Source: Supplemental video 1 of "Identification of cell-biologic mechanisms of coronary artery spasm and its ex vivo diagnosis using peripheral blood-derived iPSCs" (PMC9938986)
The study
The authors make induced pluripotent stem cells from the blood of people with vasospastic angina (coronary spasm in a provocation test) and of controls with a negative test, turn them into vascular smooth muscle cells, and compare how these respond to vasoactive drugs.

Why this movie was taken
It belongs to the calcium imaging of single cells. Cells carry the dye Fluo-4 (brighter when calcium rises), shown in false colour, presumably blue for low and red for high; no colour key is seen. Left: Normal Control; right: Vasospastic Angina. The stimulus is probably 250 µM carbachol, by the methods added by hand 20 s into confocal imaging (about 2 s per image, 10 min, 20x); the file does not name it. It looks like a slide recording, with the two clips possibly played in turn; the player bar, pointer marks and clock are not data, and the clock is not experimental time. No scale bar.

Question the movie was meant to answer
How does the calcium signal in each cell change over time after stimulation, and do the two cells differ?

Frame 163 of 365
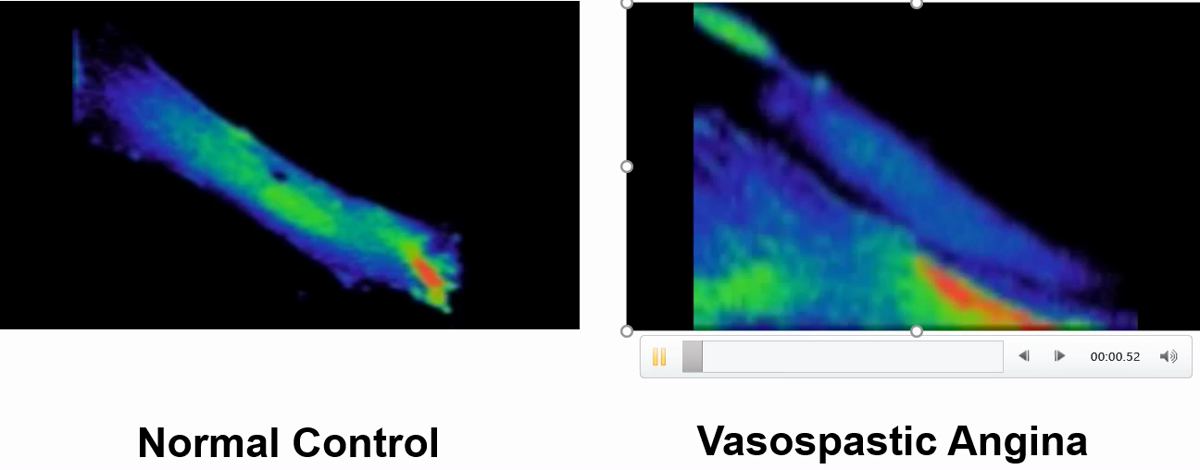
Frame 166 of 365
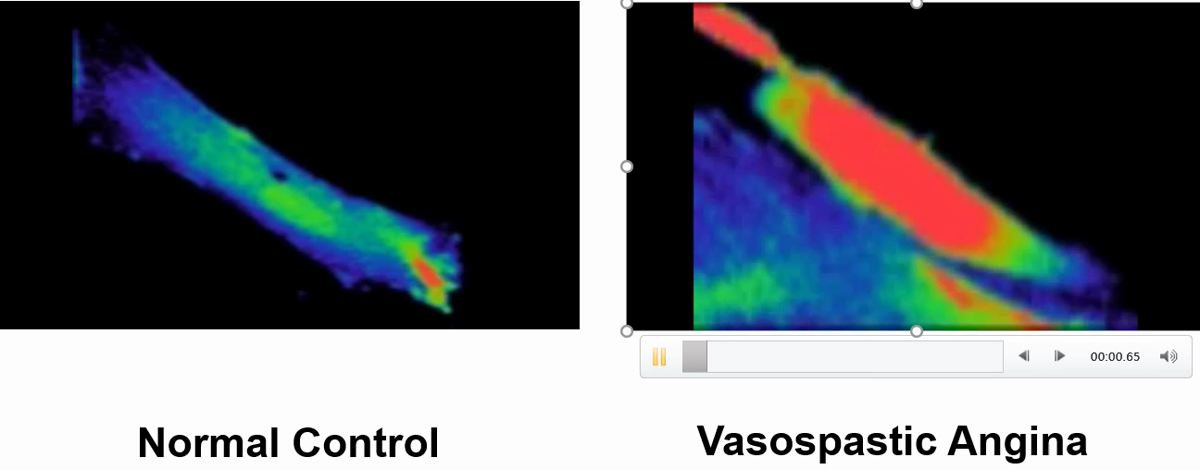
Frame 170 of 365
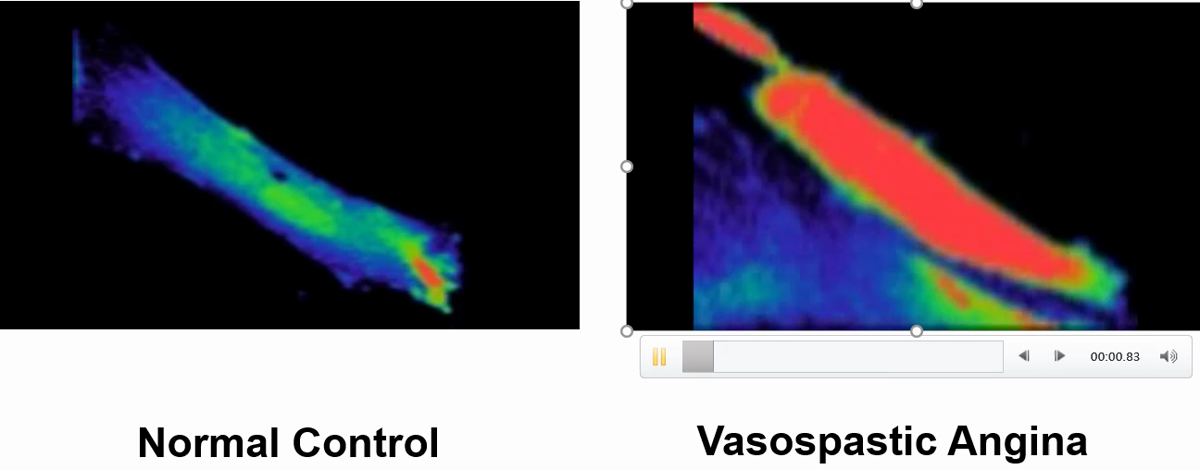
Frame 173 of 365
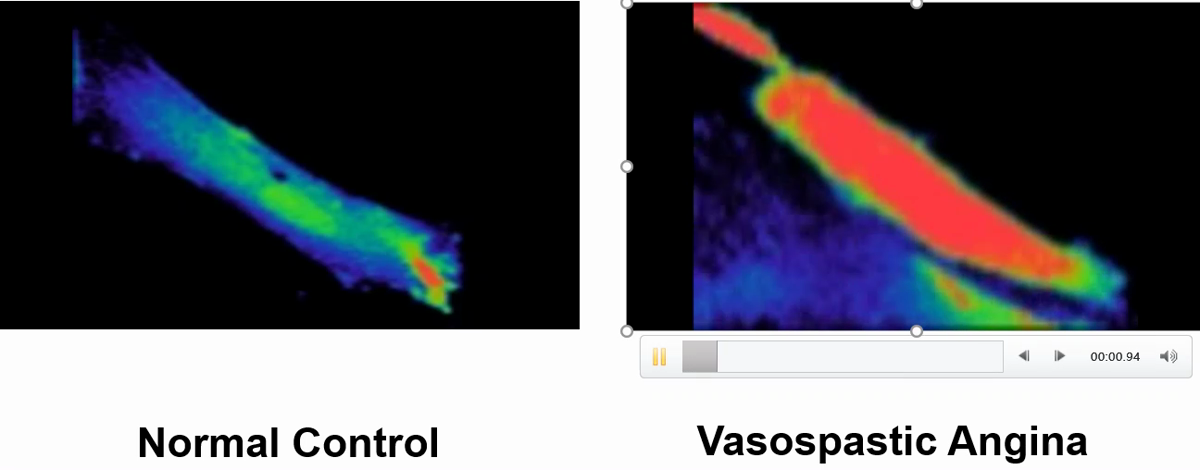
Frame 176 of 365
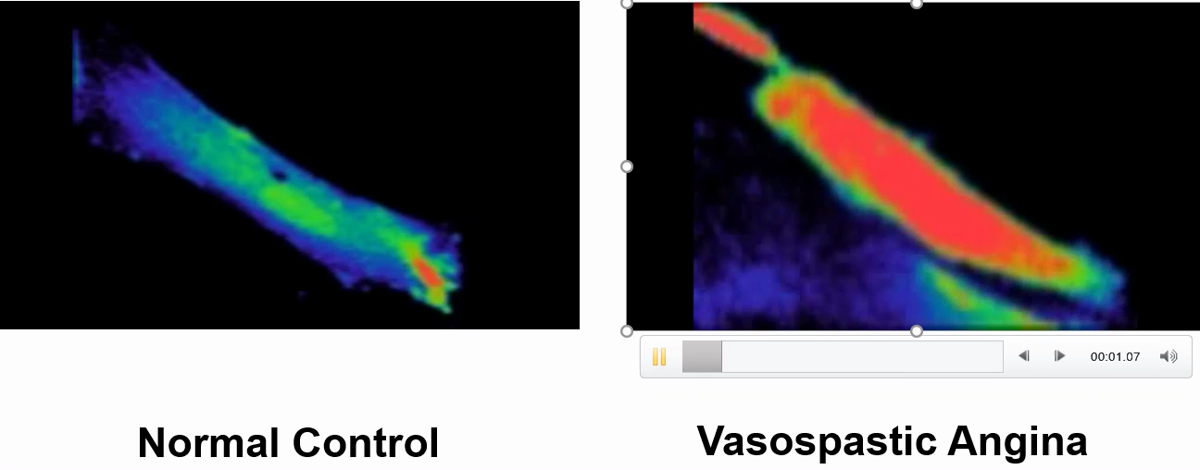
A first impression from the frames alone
A cell in the angina dish clears calcium about as fast as the control, so slow clearance may follow cell shape rather than disease. Seen: the large cell jumps from near black at player 0.49 s to strong signal at 0.52 s, and its thin region is back near the cutoff by about 1.1 s. The control peaks at 0.49 s and is below its start by 1.12 s. The thick spindle in the angina dish is still partly saturated at 1.41 s and takes until about 4 s to settle. Known: flat cells have more membrane per volume for calcium removal, and strong signals stay saturated longer. Inference: the spread within one dish is as large as the spread between the two labelled cells, and it lines up with flat versus thick shape. The slow spindle may be slow because it is thick, less spread or in a different differentiation state. Equal playback rates are assumed, and the black cutoff hides the large cell's tail.

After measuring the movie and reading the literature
Colour saturation exaggerates one cell's slow calcium decay
In the patient's dish one large neighbouring cell fades sooner than the labelled cell, but most of that gap is colour saturation of the labelled cell, and whether cell shape or disease causes the smaller remaining difference cannot be told from this movie.

The tests that the shape idea needs cannot be run here: thickness, several donors, unsaturated raw signal and seconds per picture are all missing. The whole argument rests on one large cell, one labelled spindle and one control cell.

What is seen is real. In the angina dish a large spread cell lights first, in a single picture; a small upper cell and then the labelled spindle follow. The large cell has largely faded by about 1.1 s of player time, when the spindle is still red.

I turned the colours back into an index and measured half-decay in small blocks. The raw gap is about 2.5-fold: 0.37-0.45 s in the flat region, 1.08 s in the spindle. But the spindle's first transient is saturated. Its second, mostly unsaturated transient has a half-decay of only 0.59-0.69 s, and clipping that one artificially at 0.5-0.7 of its height brings it to 1.08-1.26 s. Saturation can therefore make most of the gap.

It does not remove all of it. At equal peak the neighbour is still 1.1-1.6 times faster (0.41 v 0.59 s; wedge 0.57 v 0.67-0.69 s), and late time constants differ more (0.26 and 0.47 v 0.78 s). The black cutoff may add to this: removing 0.1-0.2 units shortens the spindle's own value from 0.62 to 0.50-0.37 s. Its true depth is unknown, and it should matter little in the bright flat region, where a baseline is just visible. The match also compares mostly a first with a second transient, and the bright wedge may be a separate cell.

The comparison with the control is weaker. Its half-decay is anywhere from 0.14 to 0.51 s by choice of baseline, because its signal falls before stimulation and ends near black. The clips' real time scales are not given, and Fig. 2A does not settle them.

So the picture is confirmed, the size of the difference is mostly display, and shape against disease cannot be told. A modest difference between cells of one culture would be ordinary: hiPSC-derived VSMCs vary widely in calcium decay (PMC6449838), and circular VSMCs clear carbachol-evoked calcium faster than elliptical ones (PMC7576209). The source paper scores peaks, not decay, and does not claim slow clearance; the Supplemental Fig. 4 image could not be opened.

One lead remains: 1 of 3 visible patient cells makes a large second transient. The others show only very small rises then, so per-cell scoring of whole raw fields would be needed.

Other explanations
1. Real cell-to-cell difference from differentiation state or calcium handling. For: the residual 1.1-1.6 fold; such spread is common in hiPSC-VSMCs (PMC6449838). Against: one pair of cells. About 55% that it contributes; about 20% as the main cause of the raw gap.
2. Shape or thickness sets clearance. For: the thinnest-looking region is fastest; circular VSMCs clear carbachol calcium faster than elliptical ones (PMC7576209). Against: thickness is inferred from dimness, and dimness itself shortens measured decay; that paper varies outline, not thickness; the control is elongated too. About 10% as the main cause.
3. Black cutoff as the main cause. For: offset tests on spindle and wedge. Against: bright flat region with a baseline near visible still gives about 0.41 s. A contributor in the thin region.
4. Disease or SERCA2a makes the spindle slow. One cell per group cannot test it. Against: more SERCA2a would by itself predict faster uptake, and the paper's example traces show no steady width difference. About 5%.
5. Unequal clip rates. Picture refresh is alike, but seconds per picture are not given. By eye, the VSA clip fits Fig. 2A at about 43 s per player second; the control fits about 85 by onset but about 40 by width. The comparison with the control stays uncalibrated.

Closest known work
PMC6449838 (opened), nearest for the spread: many hiPSC-VSMCs, carbachol among the agonists, substantial heterogeneity in time to peak, decay and duration, and a warning that selected low-throughput regions miss it. Same: decay differs among cells of one culture. Differs: no VSA patients, no shape sorting.
PMC7576209 (opened), nearest for the shape idea: VSMCs patterned as circles or ellipses, 10 uM carbachol; similar peak, slower cytoplasmic fall in ellipses (integrated calcium p = 0.057, n = 14 each) and slower nuclear decay (p = 0.035 for integrated calcium). Same direction. Differs: outline, not thickness; explained by membrane-to-store distance; no patients.
What is left as new: only that one such uneven pair appears in a VSA dish.
PMC3913720: seen only in search results.

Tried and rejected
Splice or repeated frames: rejected, cells rise in different source pictures; recorder hitches between frames 180 and 199 slow the clock too, and the clock was used for timing. Spindle edge pixels as matched controls: wide IQR, contaminated by blur and retraction. Hue-only palette: same pattern, flat 0.30-0.38, wedge 0.38-0.63, second transient 0.54-0.75 s. Calibration to Fig. 2A: inconsistent for the control. My first summary of the matched gap as 15-20% was too narrow; a check gives 1.1-1.6 fold. Treating the wedge as surely part of the large cell: dropped, since it rises in the same picture but forms a ridge (0.37 to 0.94 across it) that stays visible later, so it could be a separate overlying cell.

